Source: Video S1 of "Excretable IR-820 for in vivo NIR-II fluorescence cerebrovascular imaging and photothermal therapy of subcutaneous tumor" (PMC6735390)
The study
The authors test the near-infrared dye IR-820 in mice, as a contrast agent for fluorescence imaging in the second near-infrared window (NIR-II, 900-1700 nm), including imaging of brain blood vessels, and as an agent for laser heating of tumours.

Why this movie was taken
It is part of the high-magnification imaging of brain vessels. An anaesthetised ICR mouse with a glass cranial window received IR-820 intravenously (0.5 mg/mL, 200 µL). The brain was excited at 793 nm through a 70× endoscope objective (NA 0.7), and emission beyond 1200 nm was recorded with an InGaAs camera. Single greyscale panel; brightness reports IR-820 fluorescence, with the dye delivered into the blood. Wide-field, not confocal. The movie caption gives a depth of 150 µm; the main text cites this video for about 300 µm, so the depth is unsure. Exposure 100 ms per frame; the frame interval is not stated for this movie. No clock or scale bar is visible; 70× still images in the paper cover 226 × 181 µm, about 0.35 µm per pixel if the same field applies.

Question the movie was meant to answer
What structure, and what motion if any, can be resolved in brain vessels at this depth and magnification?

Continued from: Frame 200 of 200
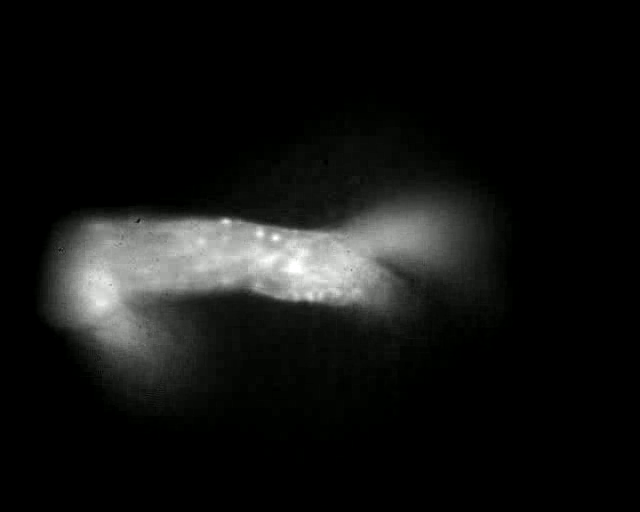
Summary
Blood flows inside an endothelial tube sealed by the blood-brain barrier. IR-820, probably bound to plasma proteins, outlines one brain vessel, a small arteriole or venule about 25-27 µm wide if the stills' field applies. Throughout frames 1-200, the vessel keeps its calibre, with no vasomotion and no growing dye haze to suggest leakage.

Bright puncta recur at wall sites from about frame 5, probably as dye held in or on the wall, and roughly three-quarters of the fine texture contrast over the lumen stays in place over 25 frames. The set of visible sites changes slowly: some fade, others appear from about 76 onward, and several creep a few micrometres toward the upper wall while the outline stays still. Before 180 the vessel wobbles by only a micrometre or two sideways, while its lower continuation extends and shrinks about every five to six frames, rising quickly and falling more slowly. This suggests rhythmic motion through focus. From 181-182 the tissue carries the vessel back and forth by a few micrometres, then almost 19 µm toward its upper-wall side between 188 and 195, with a small recoil before settling by 200.

The short rhythm would fit breathing at the 75-97 per minute seen in anaesthetised mice (PMC4858227) if frames follow one another at little more than their exposure time. The late displacement does not repeat with it: the vessel ends about 14 µm from its frame 171 position, so a lasting shift of the tissue, animal or objective must be considered. Frame times are unknown, so no rates can be given.

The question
The movie answers it partly. Structure is resolved clearly: the vessel outline, blurred continuations at both ends, and fluorescent sites a few micrometres across (frames 88, 171, 193, 200). Tissue displacement is also clear, because walls and puncta move together (181-184, 188-197), whereas the depth changes are inferred from focus.

Blood flow is not demonstrated. The changing part of the luminal grain is renewed almost completely within a frame or two and is drawn out along the axis throughout the movie, as blood smeared during exposure would be, but alignment with the camera rows could contribute. No pattern advances along the axis from frame to frame, so direction and speed remain unmeasured. The frames cannot settle whether the depth is 150 or 300 µm, or whether the vessel is arterial or venous.

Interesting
1. Puncta on the wall persist, ride with the vessel (171, 193, 200) and creep slowly across it in a common direction. They could be dye taken up by endothelium or perivascular cells, or adherent leukocytes; the shared creep fits a slow roll or tilt of the vessel better than separate crawling cells. I am fairly confident they are held on the vessel, but not of their identity. Two-photon imaging with endothelial, leukocyte and perivascular macrophage markers, plus z-stacks before and after, would test this.

2. Two kinds of tissue motion appear: a regular focal cycle of about five to six frames, and a large, lasting displacement late on. The first is probably breathing, or an undersampled heartbeat; the second could reflect lightening anaesthesia, brain movement or a mechanical shift of the setup. Both motions are clear; their causes are not. Timed frames with respiration, ECG and a skull-fixed reference would separate these.

3. The brightest patch keeps its place near the branch and moves with the vessel, while its internal pattern partly changes. It could be a vessel joining below, clustered wall dye or disturbed flow at a junction. I moderately favour fixed structure, with moving blood possibly contributing. A z-stack would reveal a junction; fast line scans or labelled red cells would test for flow.

